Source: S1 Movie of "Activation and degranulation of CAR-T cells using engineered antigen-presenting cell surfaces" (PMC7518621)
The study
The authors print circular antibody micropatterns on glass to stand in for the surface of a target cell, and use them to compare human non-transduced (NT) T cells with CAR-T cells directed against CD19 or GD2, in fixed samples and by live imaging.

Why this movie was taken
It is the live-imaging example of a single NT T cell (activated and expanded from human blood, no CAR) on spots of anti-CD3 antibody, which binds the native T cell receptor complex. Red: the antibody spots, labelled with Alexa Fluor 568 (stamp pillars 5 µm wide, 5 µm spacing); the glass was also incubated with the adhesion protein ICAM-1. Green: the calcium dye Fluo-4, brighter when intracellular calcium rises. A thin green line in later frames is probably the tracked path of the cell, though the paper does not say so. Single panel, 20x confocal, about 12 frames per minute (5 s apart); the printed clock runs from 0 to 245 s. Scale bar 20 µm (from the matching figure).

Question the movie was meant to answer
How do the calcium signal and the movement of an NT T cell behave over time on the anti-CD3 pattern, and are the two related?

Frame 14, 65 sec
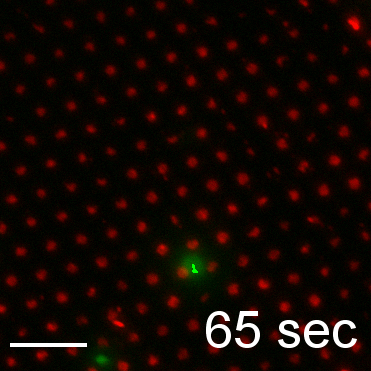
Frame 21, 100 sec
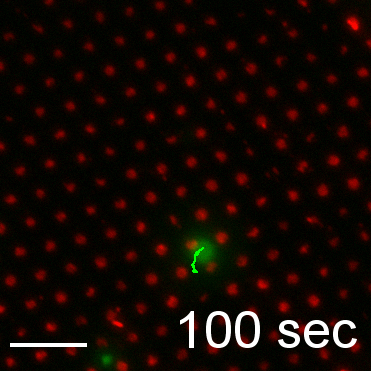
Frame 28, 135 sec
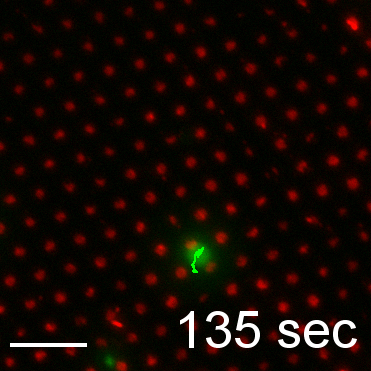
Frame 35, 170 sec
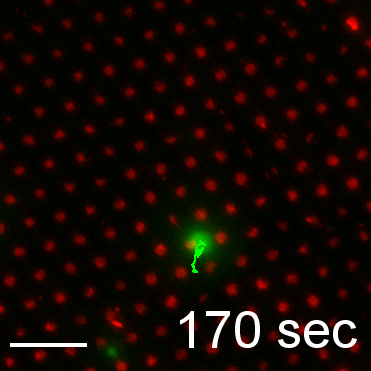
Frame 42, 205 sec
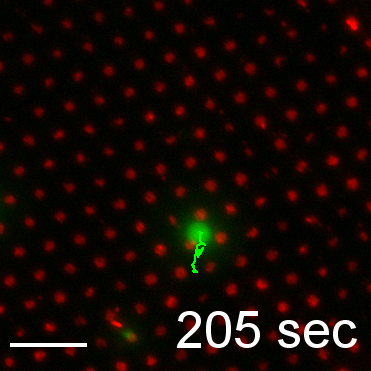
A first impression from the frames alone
Calcium seems to rise in steps while the cell moves and to level off while it rests, opposite to a simple 'calcium up, then stop' sequence. Taking the notes' measurements together, Fluo-4 is flat during the 45-65 s pause, climbs by about a third during the 65-100 s crawl, and gains mostly at 100-105 s just after the cell enters a gap, so it is nearly level for the rest of the pause to 135 s. It climbs again during the moves of 140-180 s, then stays flat or declines slightly in the final hold. The notes call the pace similar throughout, but the gains appear to cluster in or just after moves. Known biology: PLCγ1 signalling comes from newly formed receptor microclusters and fades as they age. Inference: each move may bring fresh receptors onto fresh spot edges and add calcium, while resting only maintains it. Movement would then feed calcium as well as calcium limiting movement. A change in cell height during moves could mimic the steps, and this is one cell.

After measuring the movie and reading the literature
Calcium rise is not clearly stepped by movement
In this one T cell the calcium dye is flat for about 20 seconds, climbs for about two minutes during both crawling and a rest, and then levels off; the data do not show that movement adds calcium in steps, nor do they support the paper's statement that every stop goes with a rise.

First, the limits. This is one cell with three rests and two moves, recorded with a single-wavelength dye. The tests that would settle the cause (many cells, a calcium-insensitive dye, a live ICAM-1 control) cannot be run from these files.

A T cell meeting anti-CD3 usually raises calcium and slows down. The first reader instead saw calcium climbing in steps during moves and levelling off at rest.

With the drawn track masked and drift corrected, part of that holds. Two of three rests are flat (45-65 s and 185-220 s) and both moves gain calcium. The middle rest, which the argument needs, is not flat: from 105 to 135 s the cell moves a net 0.6 µm and calcium still rises 4.5±1.6 grey levels per 10 s. Calcium also falls during part of the crawl (80-90 s), and about half of the 100-105 s jump is lost one frame later.

A short plateau followed by one ramp beats the reader's staircase (BIC 96 against 112 for the core, 80 against 94 for the total) and a model driven by path length. The strongest point against a plain ramp is that a shallower slope in the middle rest fits better when errors are treated as independent (75 against 80 for the total). With autocorrelated errors the advantage disappears, while a flat rest still does worse by about 4 units. A window early in the first move is about as slow as the rest. Moving and resting frames gain 4.0±1.6 and 5.1±2.0 per 5 s between 65 and 180 s, and other speed cut-offs and lags give both signs. A 20 s lag peak is nominally significant in the core (p=0.036) but not in the total signal or in Fig 8. The CD19 cell peaks at 10 s instead, significant in only some windows, and the GD2 movie saturates. So modest modulation is open; discrete steps are not shown.

Simple refocusing does not explain the ramp, since the core-to-halo ratio is steady after landing. A neighbour does not ramp.

The source paper plots this trace in Fig 8 and says every stop correlated with a calcium increase. That is not supported either: two of three rests show no rise, and the 115 s gain follows a one-frame dip.

I also asked whether antibody under the cell sets the rate. It looked promising in S1 (r up to 0.66, p 0.005-0.26 depending on settings) but is absent in S2. The nearest opened work reports calcium rising as cells arrest on printed anti-CD3 and calcium signals coinciding with pauses. Nothing new remains to claim.

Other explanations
1) Movement modulates calcium gain (reader, weak form). For: 2 of 3 rests flat, shallower middle rest, lag peaks in S1 (20 s) and S2 (10 s). Against: strict staircase and path models lose; zero-lag null; lag and signal dependence; the slope difference earns no BIC support with autocorrelated errors. Also, the last plateau may be the ordinary end of the rise, and the first one precedes it. Probability 0.15; strict steps under 0.05.
2) Every stop raises calcium (source paper). For: 115 to 126 at 110-115 s, and the middle rest rises. Against: that gain follows a one-frame dip, and 2 of 3 rests show no rise. Probability 0.05.
3) Antibody contact sets the rate. For: r=0.48-0.66 at 10 s lag for footprints of 11-15 px in S1, random-offset p=0.005-0.08 there. Against: smaller footprint p=0.075-0.17, zero lag p>=0.10, post hoc, and no relation in S2 (lag 10 s r -0.05 to 0.16, p 0.17-0.64). Probability 0.07.
4) Focus or cell height. Core-to-halo ratio is 18-22 after 40 s, so simple refocusing does not explain the ramp; at landing it goes from 7.6 to 18, so the 25-40 s rise is partly settling. Single-frame wiggles may still be focus. A neighbour does not ramp.
5) Bleaching or dye loss may add to the late decline; not separable.

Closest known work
PMC7518621 (source, opened): same cell and trace; concludes that stops raise calcium. Nearest known.
PMC5775504 (opened in passages): human naive CD8 T cells on printed anti-CD3 spots with ICAM-1; ratiometric calcium rises as cells decelerate, arrest and spread (average of 20 cells); motile kinapses can be durable. Differs: 10 µm spots 30 µm apart, CCL21.
PMC5747518 (opened in passages): Orai1-dependent calcium signals coincide with pauses and lower velocity, without antigen; the opposite direction to movement feeding calcium.
PMC6336795, PMC3813591, PMC7870797, PMC7991639 (search abstracts only): microclusters and patterned stimulation; background.
Nothing is left as new: the trace is published and the proposed coupling is not shown.

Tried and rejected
Staircases with 2-4 breaks, the reader's own segments, path-driven model, AR(1) refits with free or flat rest, speed thresholds 2.5-7 µm/min at lags 0-20 s, lagged correlations with phase-randomised nulls and maximum-over-lags correction, eye-digitised Fig 8, power injection, spot overlap with random lattice offsets in S1 and S2, overlap change (zero-lag r -0.46 to -0.02; best max-corrected p 0.05), core/total/halo signals, neighbour as gain control, S2 and S3 tracks.

